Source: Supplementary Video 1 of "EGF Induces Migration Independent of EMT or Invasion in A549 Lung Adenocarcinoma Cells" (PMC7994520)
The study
The authors treat A549 cells, a human lung adenocarcinoma line with a KRAS mutation, with the growth factors TGFβ (5 ng/mL), EGF (50 ng/mL) or both, and compare cell behaviour using live imaging, functional assays, immunoblots, PCR and proteomics.

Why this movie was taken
It compares the three treatments with vehicle-treated control cells over about three days. Cells were seeded in medium with 10% serum; treatment began 24 h later in serum-free medium. The images are greyscale transmitted light (phase-contrast appearance), with no fluorescent marker. Four labelled panels play together: control (top left), TGFβ (top right), EGF (bottom left), TGFβ+EGF (bottom right). Images were taken every 5 min for 72 h; the movie may not keep every image. The clock at top right reads days:hours, from 00:00 to 02:23 (71 h). No scale bar is visible. Each panel is a different field with its own starting cells.

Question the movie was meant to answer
How do the shape, movement and arrangement of the cells in each panel compare over time, with each factor alone, both together, or neither?

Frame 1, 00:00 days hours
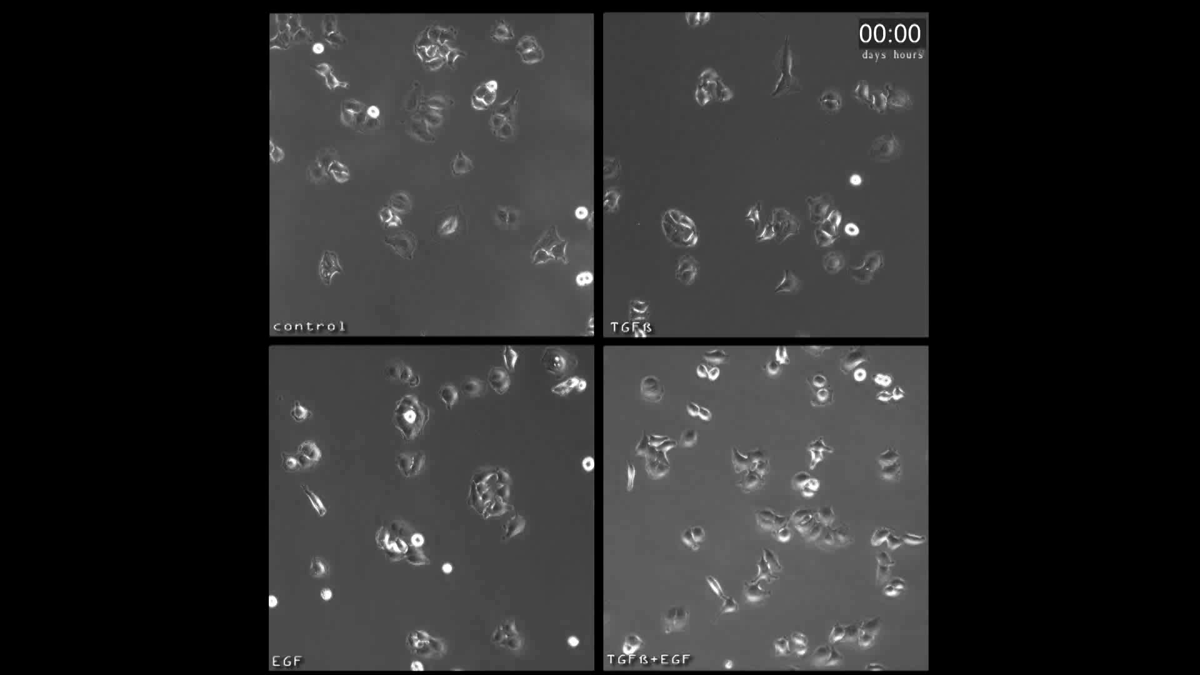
A549 cells come from a human lung adenocarcinoma and keep a partly epithelial character: they adhere to neighbours through cadherin junctions and grow as islands, yet single cells can spread and crawl. Their mutant KRAS already feeds the MAPK pathway, so one question is how much EGF, acting through its receptor on ERK and PI3K signalling, can still add. TGFβ works mainly through SMAD2/3 transcription; in other epithelial cells, and in A549, it is known to weaken junctions and drive elongated, mesenchymal shapes over a day or more. Combining them tests whether the two pathways reinforce each other, in serum-free medium where the control cells lack most outside growth signals.

At the start, all four populations look broadly alike, as expected before transcriptional programmes can change shape. Most cells sit in compact islands of a few to about ten, among flattened singles and touching pairs, some probably recent daughters. A few spindle-shaped cells already exist, including in the EGF and TGFβ panels, so elongation later must be judged as a shift in the population. Rounded, highly refractile cells are in mitosis, poorly attached or dying; one frame cannot say which. The combination field starts with more cells, which matters when comparing later crowding or contact.

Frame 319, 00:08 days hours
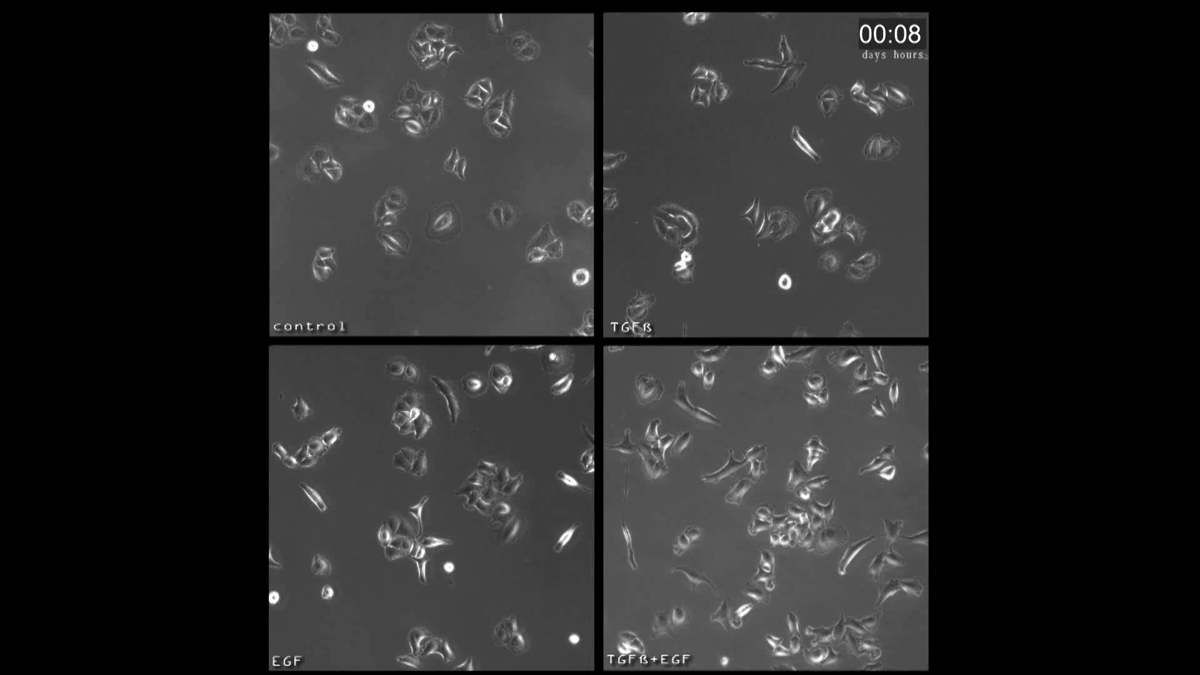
Cells receiving EGF have begun to elongate and pull apart within eight hours, most clearly in the combination. There, one spindle cell crawls away from an island while a tail still links it to a cell at the island's edge, drawn out to a thread; another stretches away from its partner, and that link thins from about 7 h and is gone by about 8 h. Front protrusion is apparently outpacing release of rear adhesion. With EGF alone, one island sends pointed cells outward within about 2 h, and the largest island loosens at its rim. This speed suits EGF receptor signalling to actin and adhesions, probably through ERK and PI3K, and suggests mutant KRAS has not saturated the response.

TGFβ-only cells mostly keep their islands, as do controls, consistent with slower SMAD-driven transcription. Cells still divide without added factor: a single control cell rounds near 5 h and becomes two. Several round cells in EGF never respread, too long for mitosis, so they are probably dead or poorly attached.

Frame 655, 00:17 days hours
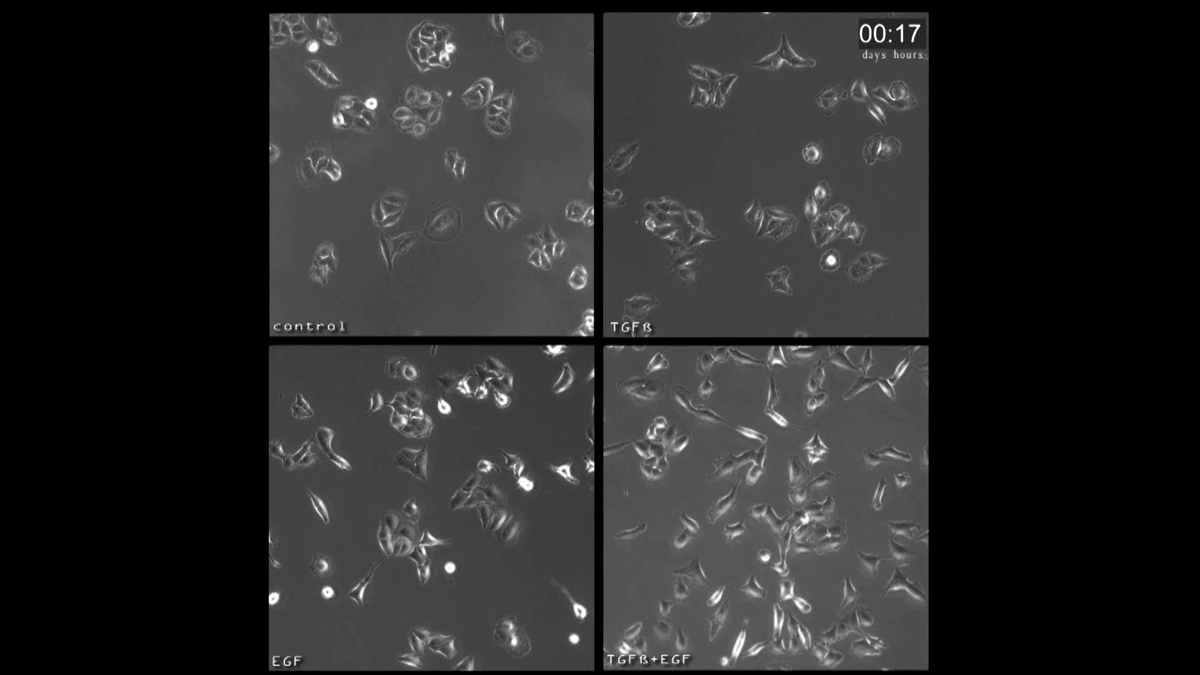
The combination now drives the most complete scattering: its central island has opened at the edges, and single spindle or multipolar cells occupy much of the space below it. Rounded cells resolve into pairs meanwhile, so division also adds cells; some daughters move apart rather than rebuilding an island. The tethered migrant loses its thread between about 12 and 16 h and continues as a free elongated cell. SMAD-driven weakening of junctions may now be reinforcing EGF-driven motility, but the denser starting field prevents a clean comparison.

EGF alone produces a mixed response. A cell leaving the central island still trails a long tail, and the largest island is elongating, yet cells also gather into a new cluster, so their capacity to adhere persists.

TGFβ cells become more angular, but their islands mostly hold and enlarge through division. Control cells also divide, while their islands remain compact: proliferation alone therefore does not cause scattering.

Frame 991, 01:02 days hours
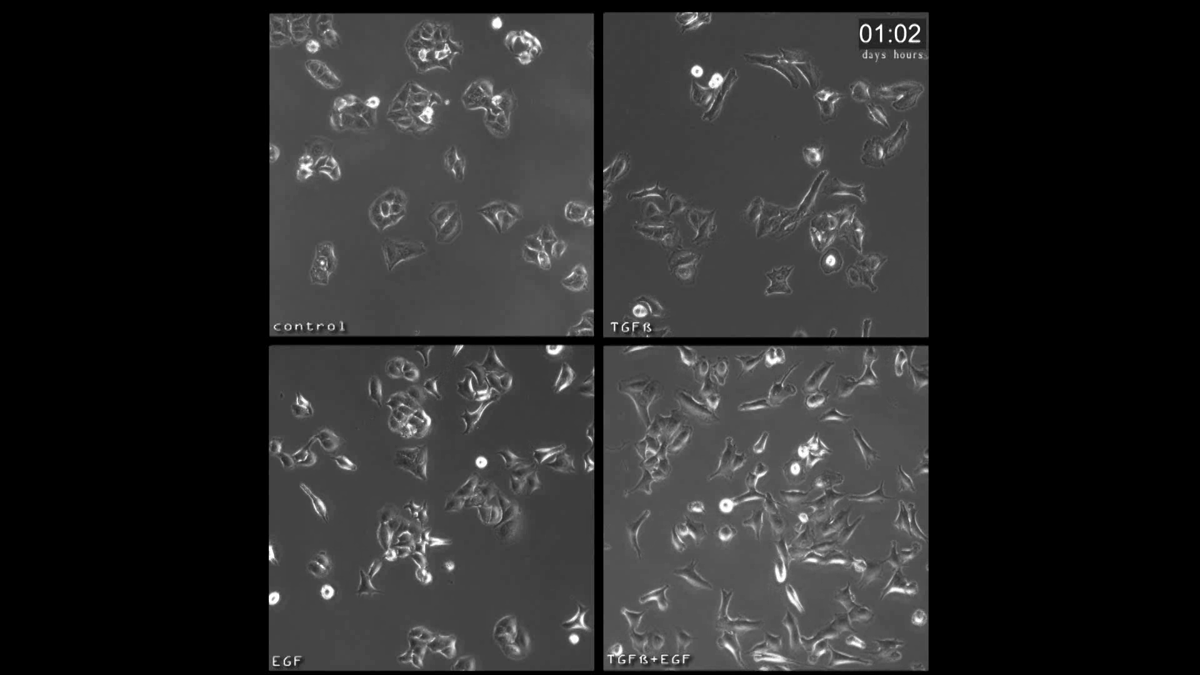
TGFβ alone now produces a clear shape change, about a day in, the delay expected if SMAD-driven transcription must first remodel cytoskeleton and adhesions. The three-armed cell seen at 17 h gives way to long, closely aligned cells, another extends blade-like from a small island by 24 h, and the large island opens into looser groups. Many cells still touch: elongation is outpacing dispersal, probably because junctions and motility change less than shape.

With both factors, the central island continues to fray into spindle and multipolar cells. The compact island beside it flattens and sends out pointed protrusions from about 21 h, yet keeps many contacts, so scattering remains incomplete. Rounded cells and doublets still appear, so proliferation probably continues.

EGF alone stays mixed. The long-tailed migrant pulls in its tether and divides near 18 h; within an hour one daughter has linked back to the island, while the other crawls free as a spindle until it touches its sister again near 25 h. Detachment here is reversible, and cohesive islands persist. Control cells round and divide inside islands that remain compact, with daughters integrating locally, so neither time nor serum withdrawal alone explains the elongation.

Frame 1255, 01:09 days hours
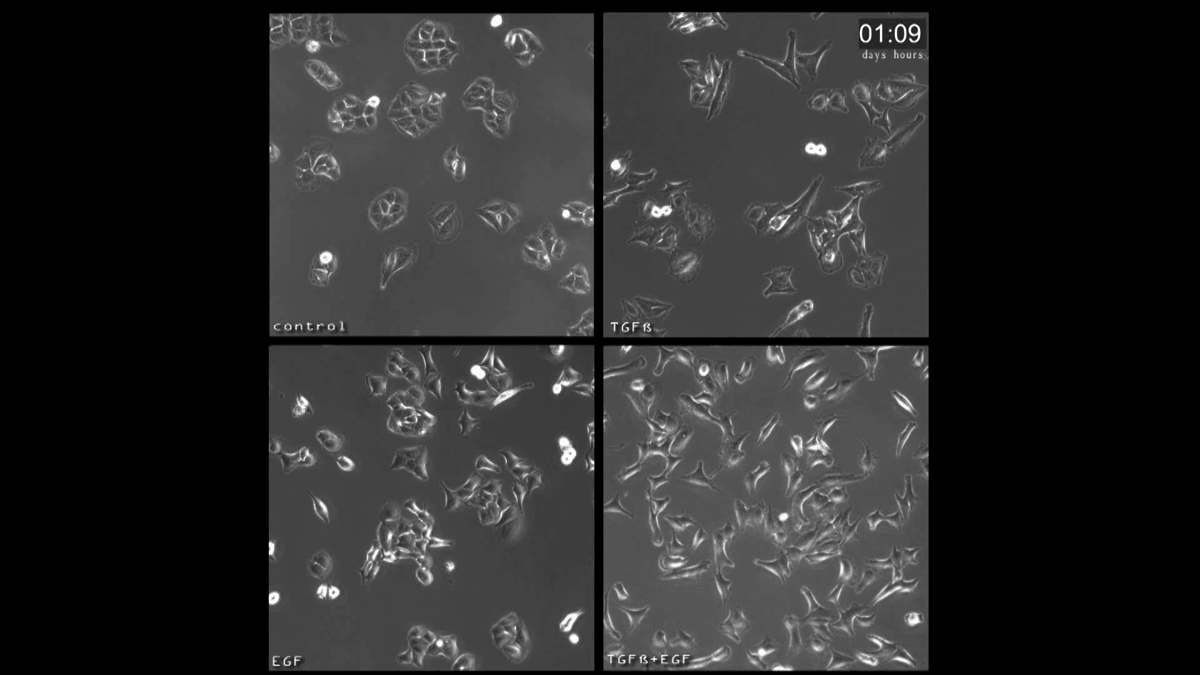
Cells receiving both factors are now reorganising, not just dispersing. The compact island that had kept its contacts opens into gaps and strings of elongated cells touching mainly at their tips. Below the fraying central island, cells line up side by side in a curved row by about 29 to 32 h, and the row thins and partly breaks by 33 h. Junctions are therefore probably short-lived and repeatedly remade, rather than absent, while contractile and protrusive activity pulls neighbours apart.

With TGFβ alone, the long aligned group splays into a forked shape. One cell there snaps in its long arm near 29 h, rounds and flattens again within about an hour without becoming two, so contraction alone can round these cells. A neighbour then rounds and is a doublet by about 31 h, and the group is spread and elongated again by about 32 h. The shape thus probably survives mitosis, and fresh doublets elsewhere argue against complete cytostasis.

EGF islands grow spikier at their rims but stay cohesive; the daughters of the former long-tailed migrant are drawn back against their island's edge by 33 h. Control islands reflatten after their bright cells resolve, though one angular control cell or small group becomes teardrop-shaped, so some polarisation occurs without added factor.

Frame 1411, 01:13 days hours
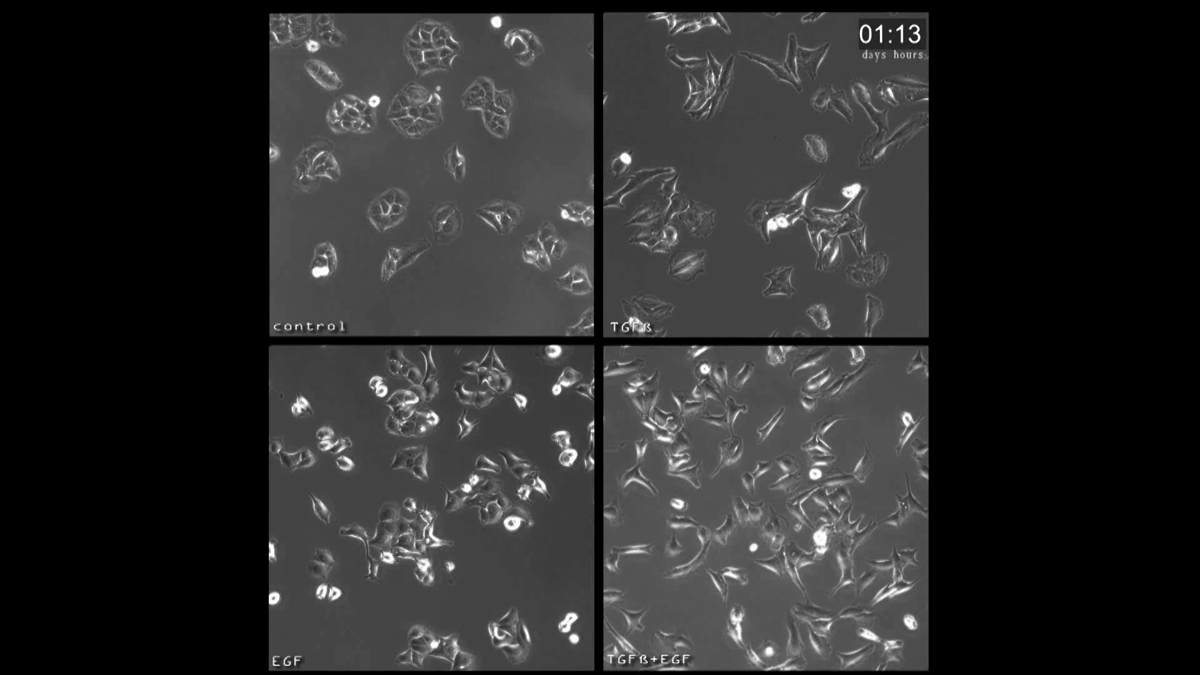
Division is now prominent under every condition, so the shape differences arise among cycling cells. With both factors, cells near the upper left edge round by about 34 h, form doublets, and by about 35 h elongated cells occupy the site again, suggesting that daughters rapidly rebuild polarised adhesions. A cell below the central island instead stays round for nearly three hours, so it may be delayed in mitosis or dying. Around it, crowded cells spread into a looser network touching mainly through tapered ends.

TGFβ-treated cells also divide: a cell in the group carrying the long blade-like cell and one at the tip of the large group round and become doublets by about 37 h. An isolated doublet, however, flattens by about 35 h into a single compact oval with no visible border between two daughters. Elongation is not instantly restored there, and cytokinesis may have failed to finish.

EGF cells round more often after 35 h, while the largest island sends out a long side arm yet keeps its cohesive core. The control teardrop lengthens, rounds at one end near 37 h and respreads; larger control islands remain compact.

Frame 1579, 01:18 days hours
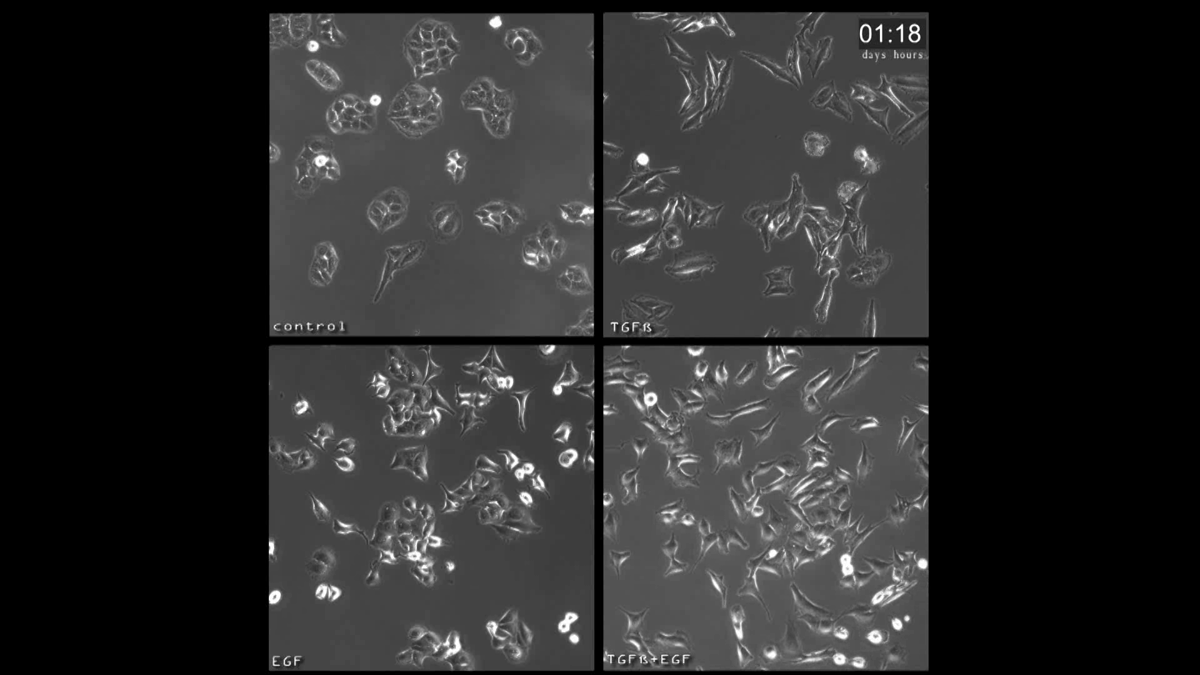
TGFβ-treated cells now show that elongation can be coupled to directed crawling. A compact cell below the large group stays oval until about 39 h, stretches into a front-rear polarised shape by 40 to 41 h, and crawls up to touch the group's tip by 42 h. Polarity is thus rebuilt hours after a compact phase, and motility can restore contact as well as break it. Nearby, an elongated cell rounds by 41 h and is a doublet by 42 h; the left-hand island passes through several such divisions and emerges as loose spindle pairs.

With both factors, crowded cells align side by side in the centre, probably through contact guidance. Rounded cells multiply toward the lower right from about 40 h, some as doublets, suggesting mitoses, though death is possible.

With EGF, the largest island's side arm thins to a thread behind a spindle cell, while its core holds. Control islands add cells and stay compact, although the teardrop draws out a long tail.

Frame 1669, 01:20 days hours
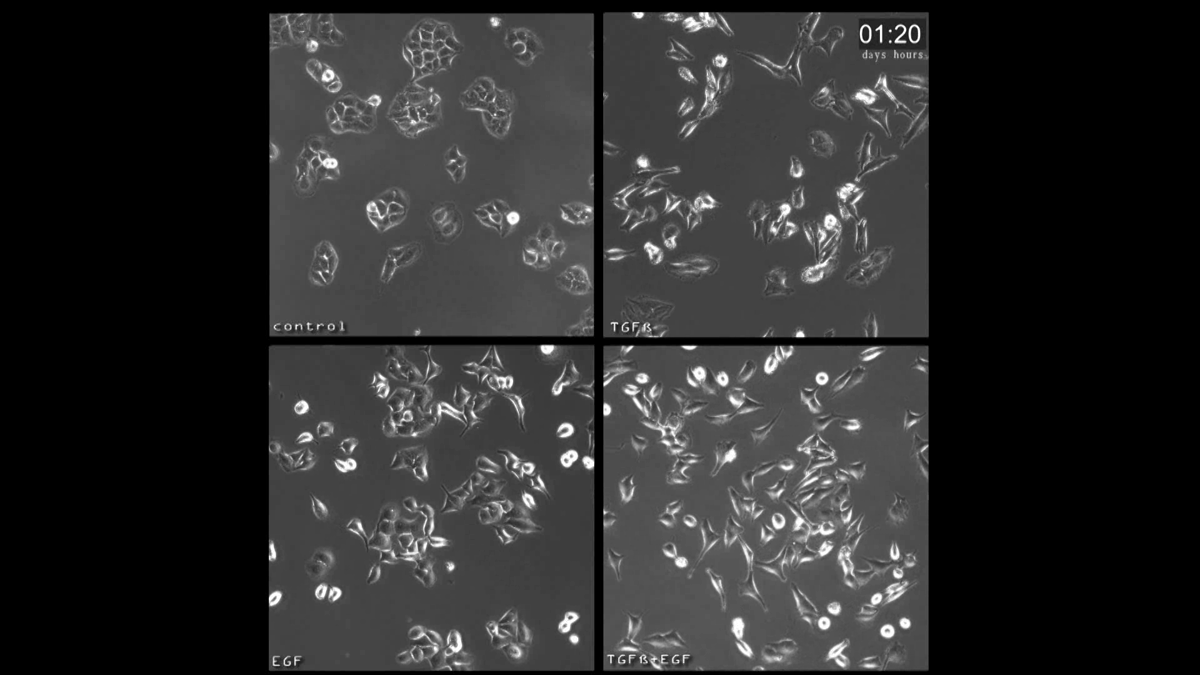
Cell contraction now dominates over spreading, most strikingly with TGFβ alone. The migrant that reached the tip of the large group pulls in its long body from about 43 h and bunches into a bright, rounded mass against it; by 44 h the group has broken into shorter, thicker cells, some separated by new gaps. Actomyosin tension probably overcame rear adhesions and cell-cell links. Not all the rounding is contraction: in the left-hand pair one cell rounds and is dividing by about 43 to 44 h.

With both factors, many cells across the field round from about 43 h, suggesting a wave of mitosis, contraction or weakening adhesion; most have not yet resolved into pairs.

The control teardrop also withdraws its tail, and the EGF side-arm spindle draws closer to its island. Retraction in all four panels could mean a shared disturbance, such as temperature or pH, with less cohesive cells most affected. Control islands still hold together through several divisions.

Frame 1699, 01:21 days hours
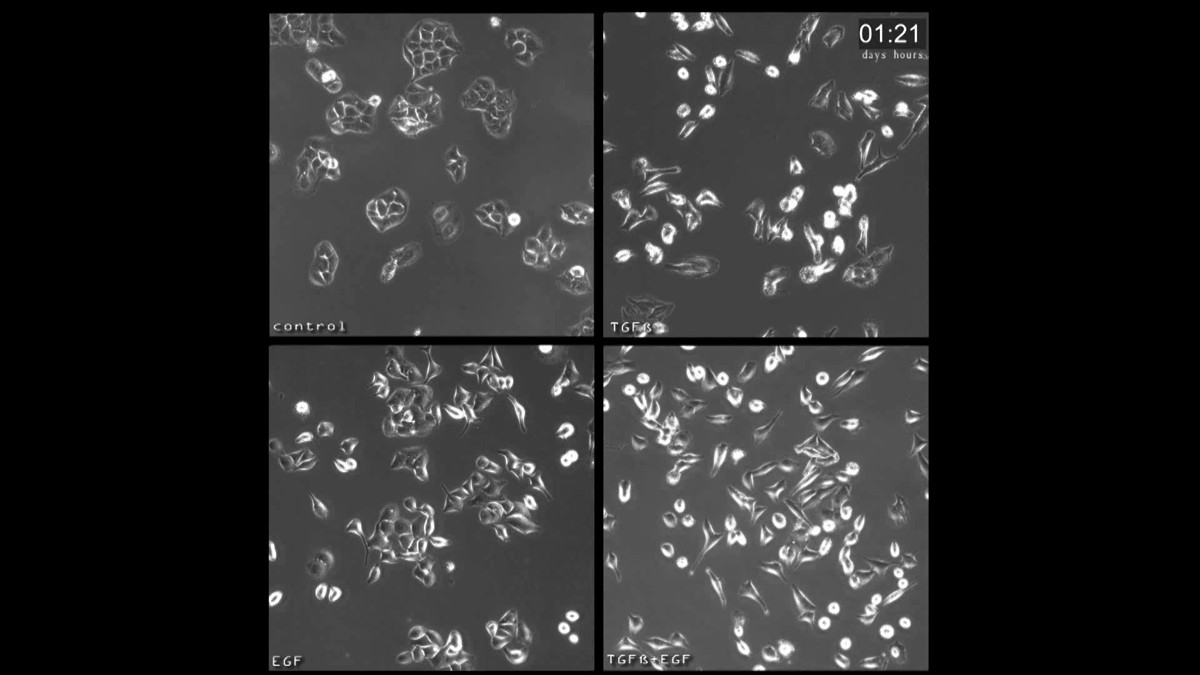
TGFβ-treated cells now lose their spread shape rapidly, with the most stretched cells going first. The long-armed forked group pulls in and separates into short spindles and bright round cells. Soon afterwards, the aligned cells of the large group shorten and break apart into rounded bodies. A flat cell beside that group holds until late, then contracts too. Between about 44 and 45 h the area covered by bright, rounded cells roughly triples. Such closely timed rounding, mostly without resolving into pairs, fits contraction and loss of adhesion better than a wave of mitosis. Actomyosin tension probably exceeds what integrin adhesions can hold, though early death is possible. Several broad, flat TGFβ cells stay spread, so adhesion varies within this population.

With both factors, the rounded area nearly doubles in the same hour, while some spindles remain stretched. Control and EGF islands respond at the same time, but only weakly: their cells draw up, so borders within the islands brighten, yet neighbours stay joined. A shared disturbance of temperature, pH or medium therefore remains the simplest trigger, with TGFβ-treated cells, which are stretched and loosely joined, losing most shape. A small focus change could add to the brightening, but not to the withdrawn processes.

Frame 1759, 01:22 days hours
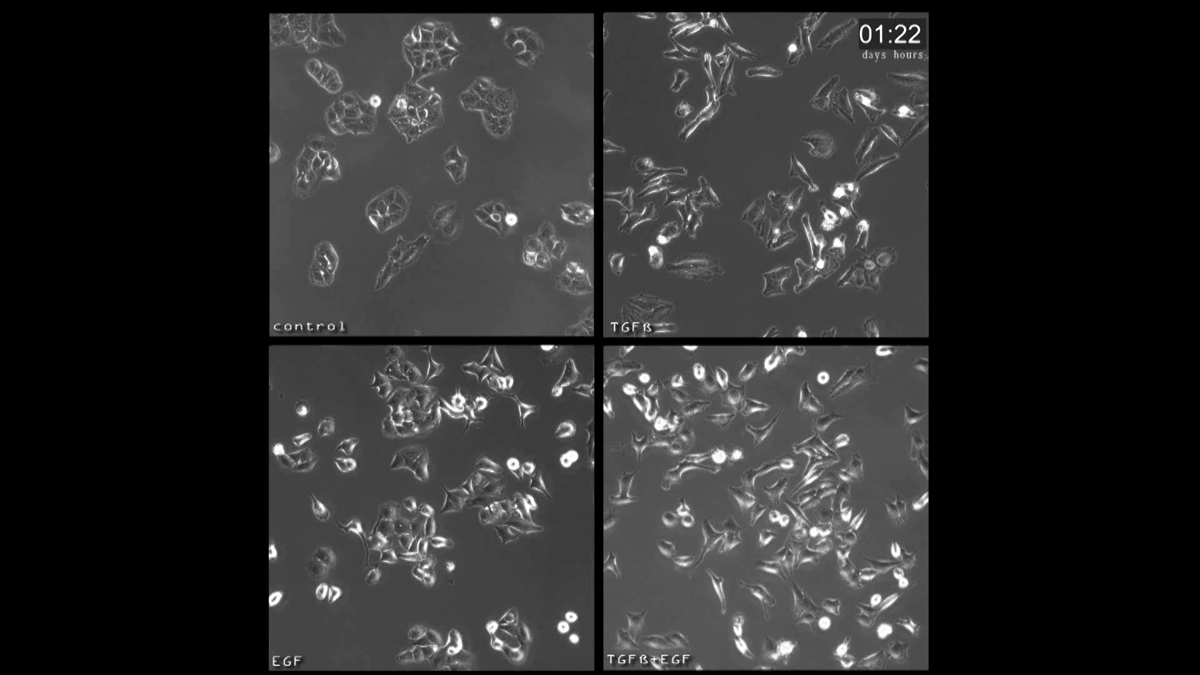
TGFβ-treated cells reach their most rounded state at about 45.5 h and then reverse most of the collapse within about an hour. Small round bodies spread again: those near the top rebuild long spindles that join in chains, while compact cells at the foot of the large group flatten into angular, multipointed shapes. This is too fast for a new transcriptional programme and fits relaxing actomyosin tension with renewed actin protrusion and integrin adhesion. My earlier suggestion of early death was therefore wrong for most of these cells, although a bright cluster beside the large group stays rounded.

The other three populations peak and recover with the same timing. With both factors, many cells respread, some into forked or multipolar shapes, but others stay round. The borders of control islands lose their extra brightness by about 46.5 h and the teardrop lengthens again. EGF islands relax only partly, with some rim cells still rounded. This synchrony across separate cultures points strongly to a shared, temporary disturbance, perhaps of temperature or pH, rather than to a response caused by TGFβ. TGFβ probably sets how far cells collapse, and the elongated state itself persists.

